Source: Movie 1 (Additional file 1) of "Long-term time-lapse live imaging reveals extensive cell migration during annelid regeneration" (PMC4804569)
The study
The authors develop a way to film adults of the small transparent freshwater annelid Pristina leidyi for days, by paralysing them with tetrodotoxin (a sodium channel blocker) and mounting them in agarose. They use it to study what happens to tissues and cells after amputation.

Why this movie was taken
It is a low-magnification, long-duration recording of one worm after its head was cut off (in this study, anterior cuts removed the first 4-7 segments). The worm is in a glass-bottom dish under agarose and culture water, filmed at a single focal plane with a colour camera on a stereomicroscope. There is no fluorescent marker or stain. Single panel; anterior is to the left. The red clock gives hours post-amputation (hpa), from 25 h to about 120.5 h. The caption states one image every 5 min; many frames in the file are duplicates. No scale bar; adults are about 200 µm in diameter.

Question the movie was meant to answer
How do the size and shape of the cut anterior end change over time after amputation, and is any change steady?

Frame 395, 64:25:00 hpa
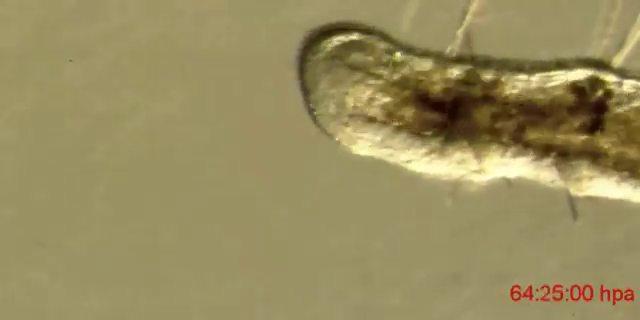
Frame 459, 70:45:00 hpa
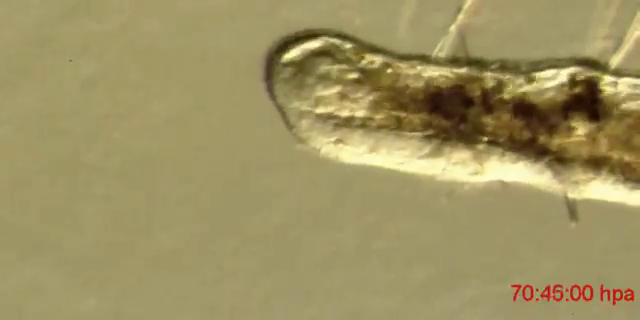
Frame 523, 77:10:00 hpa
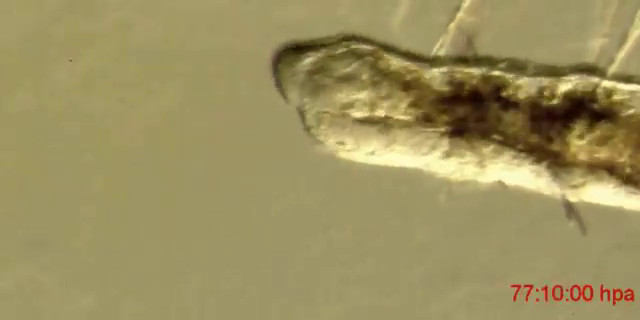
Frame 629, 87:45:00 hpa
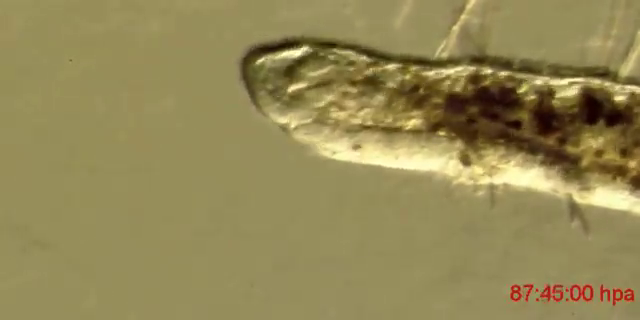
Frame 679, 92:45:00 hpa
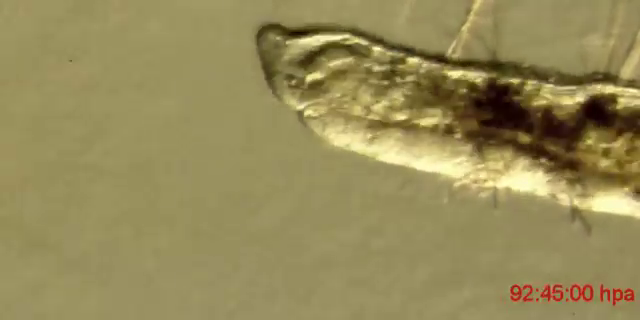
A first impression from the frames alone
Reversible recoils and bends start around 60 h and become commoner as the head forms, despite tetrodotoxin. Seen: the front is quiet from about 32 to 60 h, recoils at 60:25, 64:25 and 68:10 with dorsal tilt, and later makes repeated ventral flexes (102:45, 105:10, 107:25, 119:00) that reverse within minutes to hours. The early recoils bend dorsally and the later ones mostly ventrally. Inference: new or reconnected longitudinal muscle becomes active by itself, new neurons escape the toxin, or the toxin loses effect. The change in direction hints that ventral muscle or its control comes into use later than dorsal. Length changes from contraction would then mask growth rate.

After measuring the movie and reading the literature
New heads move on worms called irreversibly paralysed
In one toxin-paralysed, beheaded worm filmed for four days, brief reversible movements become larger and commoner; the four large upward recoils all shorten the old stump, while four of the six sharpest downward bends leave the old stump still and involve only the new head.

The cause could not be tested: the decisive comparison, uncut worms from the same toxin batch filmed for five days, is not in the paper's movies. What follows is about where and when one worm moved.

The authors describe tetrodotoxin paralysis as irreversible, with no return of normal mobility. Movie 1 is nevertheless not still. Large recoils of the front tip number 0 in 168 frames from 26.5 to 60 h, three in the next ten hours, and 14 in 53 frames after 110 h. Most reverse by the next kept frame, about ten minutes later. The start is not sharp: the wound end twitches at 35 and 41 h, flow shows further small movement at 26-45 h, and 70-90 h has only one large recoil. Movie 3's worm recoils at 41 h. A longer head also swings further, which inflates later amplitudes.

The informative result is regional. All four large dorsal recoils (60.4, 64.4, 68.2 and 92.8 h) shorten the old stump, which supplies 49-78% of the measured shortening. They are not simply new muscle switching on. Ventral flexes are mixed. Of 16 ventral frames, seven leave the stump within the range of event-free frames and nine do not. Among the six sharpest, four leave it still (105.2, 107.4, 108.2 and 113.8 h), whichever cut plane within 25 px is used; two show slight stump shortening. In synthetic tests the method read no stump change for imposed head-only bends and recovered most of an imposed stump shortening, though real frames fit less well.

The dorsal-to-ventral order is a tendency in one worm. No ventral tilt of 3 degrees occurs before 77 h, but the largest dorsal recoil follows at 92.8 h, and neither other head movie shows the order.

Movement itself repeats in three of three movies opened. Movie 3's head retracts strongly at 94-116 h.

The best guess is incomplete or fading block in the stump, joined by working muscle in the new head. The Methods wash the toxin out and cut immobilised worms, so the head may never have met toxin, but this worm's schedule is not given and Fig. 2 does not show it. Whole-body fading block is a serious rival, because the stump also moves in most ventral frames and late in the movie. Early wound-end twitches show that local movement alone does not prove new muscle.

The passages and figures opened do not report these movements, and the hourly smoothed growth curve would hide them. A regenerated head becoming functional is ordinary; the practical lesson is that late length and shape in this preparation can include contraction.

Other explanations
1. Incomplete or fading block in the whole body, with no special role for new tissue: about 28%. For: 4 of 4 dorsal recoils and 9 of 16 ventral frames involve the stump; activity at 26-45 h; recoil at 41 h in Movie 3; authors report incomplete paralysis at lower dose or shorter exposure. Against: still stump in 4 of 6 sharp flexes.
2. New head muscle or neurons alone (the reader's main idea): about 7%. For: those four flexes. Against: 60-68 h recoils lie 49-78% behind the cut plane.
3. Toxin-insensitive gut, vessels or fluid pressure moving a passive body wall: about 10%. For: gut peristalsis continues; gut expulsion with posture change in Movie 2. Against: sharp one-sided folds at the mouth.
4. Drift, agarose slip, focus, splicing: about 5%. For: the rear shifts in the first hour. Against: rear nearly still later, poses return, debris in Movie 3 stays put.
5. Growth, leverage, confinement: explains the slow dorsal tilt (-2 to +12 deg) and part of the amplitude rise, not fast reversals.
Direction change: late ventral muscle is possible but untested. Simpler: early dorsal tilt accompanies stump shortening, and ventral flexion starts when the head itself can bend.

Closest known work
Nearest: PMC4804569 (source, opened). Same worm, toxin and movies; allows incomplete paralysis and insensitive channels. New here: counted reversible movements and their split between stump and regenerate.
PMC4657251 (opened, passages): Timarete head regeneration; new longitudinal, circular and mouth muscle by about 96 h. Differs: fixed tissue, another species, no toxin or movement; no support in the passages read for dorsal muscle before ventral.
PMC8392629 (opened, passages): review; nerve reorganisation with behaviour change after cutting, muscle contraction at wounding. No toxin-treated regenerate.
PMC8623021 (abstract only): Capitella regrows nerves and muscle.
Eight searches, limited to titles and abstracts of open papers, gave no report of a moving regenerate on a toxin-treated annelid.

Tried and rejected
Rejected: 'new muscle explains the 60 h recoils' (stump share 49-78%); 'all late ventral flexes are confined to the regenerate' (7 of 16 frames); 'clean onset at 60 h' (earlier activity in Movies 1 and 3). Methods: frame difference is too blunt; tip position mixes bending, growth and leaving the frame; first flow run returned no output, repeated in checks and then in a check with synthetic checks; phase correlation in Movies 2 and 4 jumps falsely with defecation or tissue breakdown, so events were checked by eye; the Movie 3 score is affected by focus and magnification. Not done: full correction for leverage; stump-versus-head split in Movies 3 and 4.

